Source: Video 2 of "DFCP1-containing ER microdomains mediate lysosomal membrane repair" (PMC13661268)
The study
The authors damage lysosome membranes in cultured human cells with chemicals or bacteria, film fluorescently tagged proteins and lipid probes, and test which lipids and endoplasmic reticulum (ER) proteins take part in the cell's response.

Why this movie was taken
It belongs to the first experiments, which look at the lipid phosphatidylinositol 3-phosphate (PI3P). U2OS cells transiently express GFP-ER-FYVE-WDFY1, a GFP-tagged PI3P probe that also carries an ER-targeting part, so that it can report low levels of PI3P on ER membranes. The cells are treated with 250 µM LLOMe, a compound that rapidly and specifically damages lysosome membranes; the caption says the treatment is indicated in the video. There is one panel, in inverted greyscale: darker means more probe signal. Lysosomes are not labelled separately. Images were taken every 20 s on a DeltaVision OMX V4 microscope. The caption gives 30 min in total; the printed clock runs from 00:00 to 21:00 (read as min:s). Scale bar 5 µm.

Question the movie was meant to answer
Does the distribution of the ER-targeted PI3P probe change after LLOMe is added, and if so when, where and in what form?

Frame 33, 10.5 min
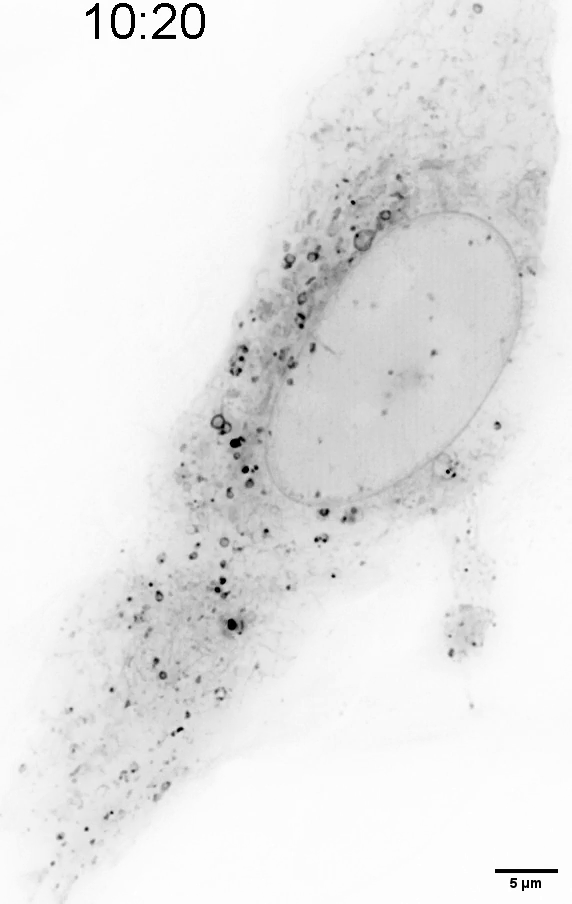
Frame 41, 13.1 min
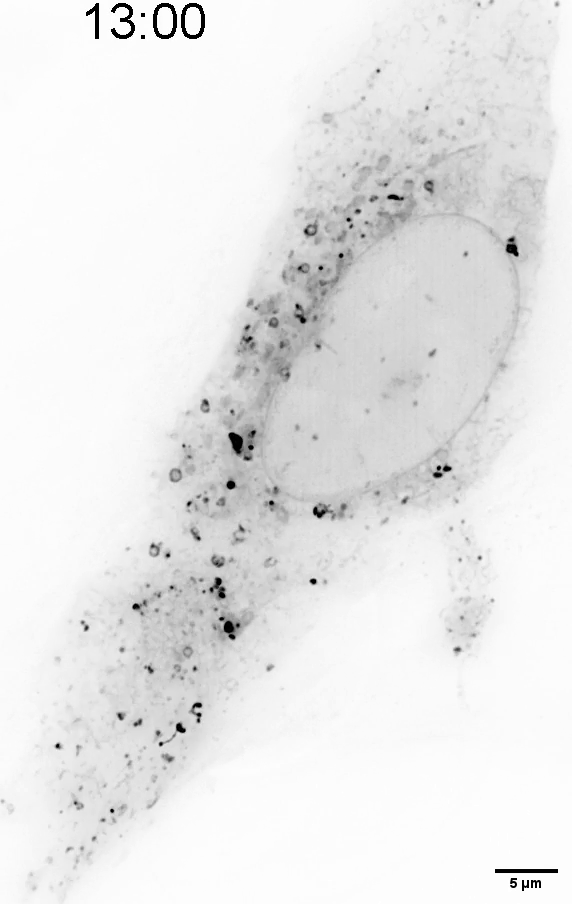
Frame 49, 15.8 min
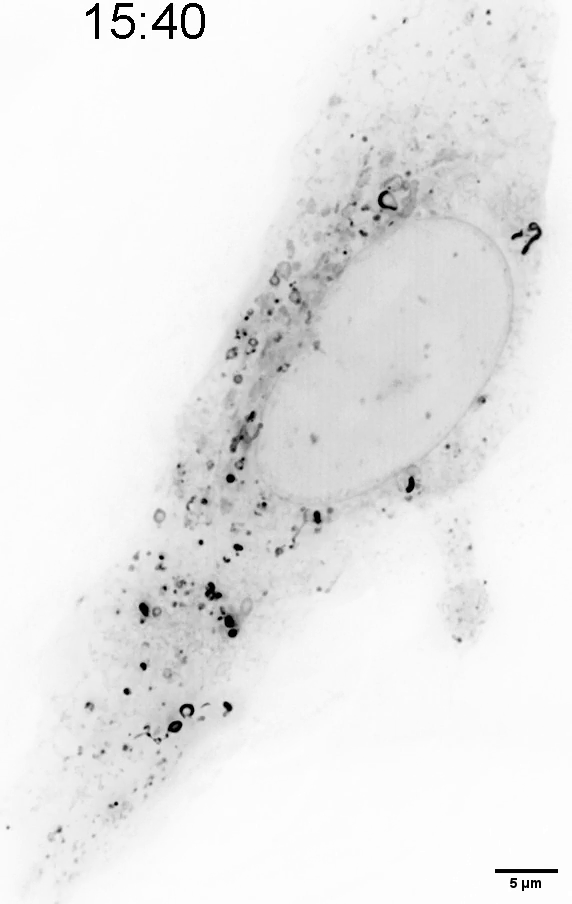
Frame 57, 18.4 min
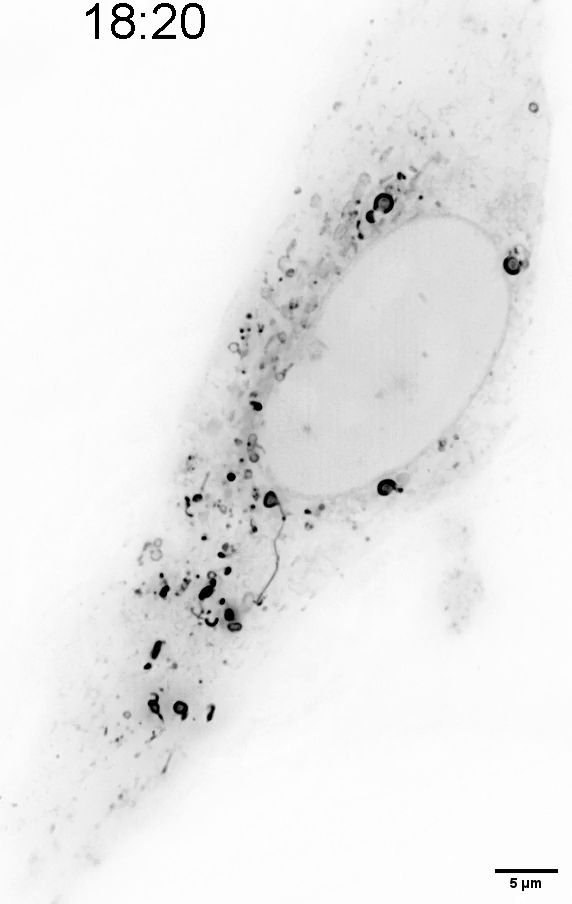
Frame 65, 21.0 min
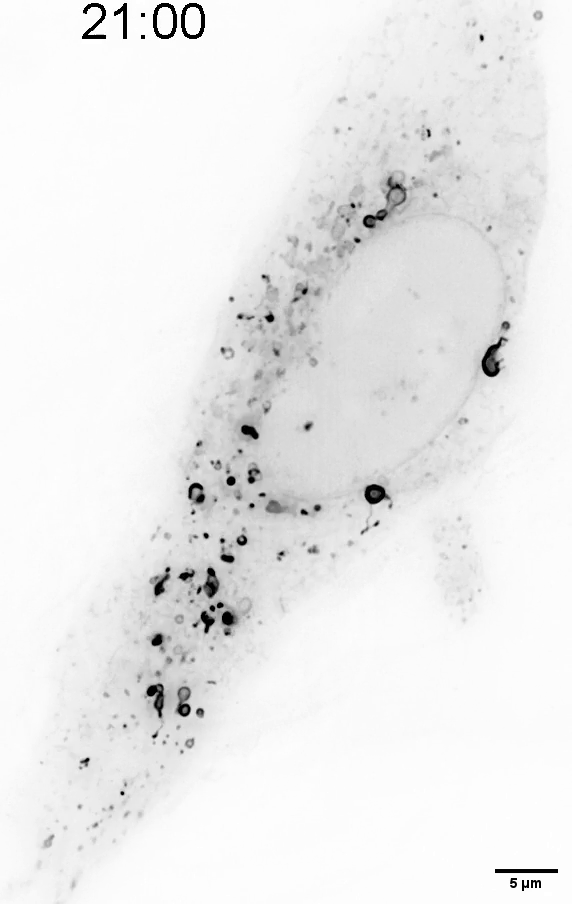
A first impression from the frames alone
The dense cap seems to curl up beside its pale vesicle instead of wrapping it. Seen: from 14:00 to about 16:40 the cap lies on one side of a larger pale vesicle. By 17:20-18:20 it is a C or notched ring with its own small lumen, while a pale body remains next to it. At 20:20-21:00 the dense ring stands without an obvious pale partner. Inference: if the cap were engulfing the vesicle, the pale lumen should end up inside the ring. Curling alongside instead suggests a membrane sheet folding on itself, a domain pinching off the vesicle, or an omegasome-like structure growing from the contact. Tilt or overlap in depth could give the same view. This bears on whether PI3P membranes surround damaged lysosomes or are reshaped next to them.

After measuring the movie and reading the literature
Dense arc becomes a ring; pale neighbour stays
After lysosome damage, one dense patch of ER-targeted lipid probe in one cell grew from an arc into a ring; the pale body beside it was already a separate neighbour, so its staying outside does not show that the membrane curled up instead of surrounding its target.

Whether the ring ends up around a lysosome cannot be tested in this movie: there is no lysosome channel and no depth. What can be tested is the argument that it does not, and that argument fails.

When lysosomes are injured, the ER forms patches rich in the lipid PI3P next to them. In this one event in one cell, the shape change is real: from 14:00 a dense arc passes through a C or notched ring and ends as a ring about 1.6 µm across.

Two parts of the description need correcting. Early on, two faint objects touch the arc. V1 has a thin rim and pale lumen, and the arc sits on that rim. V2 is a filled pale body on the nuclear side, separate from the start. The body later seen beside the ring is V2, and it never disappears: it is above cytoplasm in 21 of 21 frames measured, through the last. So 'the pale lumen should be inside the ring, but it is outside' follows the wrong object.

V1 is faint. A blind search finds it at a steady offset in 5 of 5 frames (44-48), but rings as strong occur beside some other dense spots. In frames 49-65 the search finds no such ring holding its place outside the dense one. V1 may be covered or may have left the plane.

Nor is a fixed amount of signal being bent: it grows several-fold. Elongation switches back and forth (0.55, 0.94, 0.62, 0.57, 0.77 over frames 50-54), as a ring or bowl turning in depth would give; that is inference.

Three of five other movies opened show a bar or arc becoming a ring, one author-chosen event each. With this same probe, LAMP1 is brighter inside the ring than outside, although its peak lay outside the outline in the two earliest of five frames. With DFCP1, a bar becomes a ring over an ER-bordered vesicle in about 85 s, and in another movie a ring overlapping a LAMP1 outline; that last comparison is visual, because segmentation failed.

The paper already reports ring-shaped PI3P domains in this movie and DFCP1 domains encircling parts of damaged lysosomes. Ring growth from a spot is the known course of omegasomes, and ER wrapping of damaged lysosomes is published. No figure could be viewed.

Verdict: shape change confirmed; exclusion of the partner not supported. A ring-shaped ER domain over V1 is about 60% likely, an omegasome-type ring 20%, folding beside the vesicle 10%.

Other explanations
1. Omegasome-type ring growing from the contact, possibly starting lysophagy (about 20%). For: omegasomes go from spot to ring about 1 µm wide (PMC10329651, PMC9562894). Against: mean omegasome lifetime near 330 s with later constriction; this object is followed for about 7 min, reaches 1.6 µm and has not constricted. Untested: no LC3 or p62 channel. It overlaps the main explanation; the difference is mainly what the ring contains.
2. Sheet folding on itself beside its vesicle, the first reader's reading (about 10%). For: a pale body stays outside, and V1's fate is hidden. Against: that body (V2) was separate from the start; signal grows several-fold; no V1-like ring is found outside in 49-65.
3. PI3P-rich swollen endosome (about 7%). For: bright rings exist before LLOMe. Against: this one grows from an arc more than 10 min after LLOMe. Untested: no endosome marker.
4. Domain pinching off V2 (about 3%). No neck to V2 and no loss of V2 signal were seen (62-83 throughout); side tubules at frames 56-65 run from the ring away from V2.
Artefact: saturation thickens the rim and depth changes contribute to shape changes; neither explains the several-fold growth in area.

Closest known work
PMC13661268 (opened), nearest: same movie and probe; ring-shaped PI3P/DFCP1 ER domains that partly encircle damaged lysosomes. What is left as new is only the frame-by-frame course of this one event and the unanswered question of what the ring contains.
PMC10329651 (opened): in starved cells a DFCP1 spot grows into a ring with a visible lumen, then constricts as the phagophore forms a pocket and buds. Same ring growth; different trigger and cargo.
PMC9562894 (opened, passages): punctate DFCP1 domains expand into circular omegasomes of about 1 µm with phagophores inside. Starvation, no lysosome target.
PMC13328759 (opened, passages): extensive ER wrapping of LAMP1 lysosomes after LLOMe, needing VPS13C and PI4K2A. General ER markers, not PI3P domains.
PMC10561555 (search result only, not opened): ATG8 conjugated directly to damaged lysosome membranes; a different marker.

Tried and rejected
A first V1 ring score was open to blur from the dense arc, so it was repeated with dark spots and a 3-px margin masked, against positions beside other spots. V1 held in 44-47 and weakened by 48-50.
A blind search for any V1-like ring left outside in 49-65 was then run. None held a steady place; but the same search finds rings as strong beside some other dense spots, so V1's strength alone proves little, and a negative cannot separate 'covered' from 'out of plane'.
V2 scored as a ring was mostly not above chance; it is a filled body, so mean contrast was used.
Automatic DFCP1/LAMP1 segmentation in Video 12 never closed a hole and its centroid jumped between objects, so no axis-ratio claim is taken from it.
Lumen brightness was dropped as a test of content because the rim is saturated.
The lower-left arc (x 270-330) was considered as the reader's site: it also becomes a ring, carries long tubules, leaves the plane by frame 60 and fits the description less well.

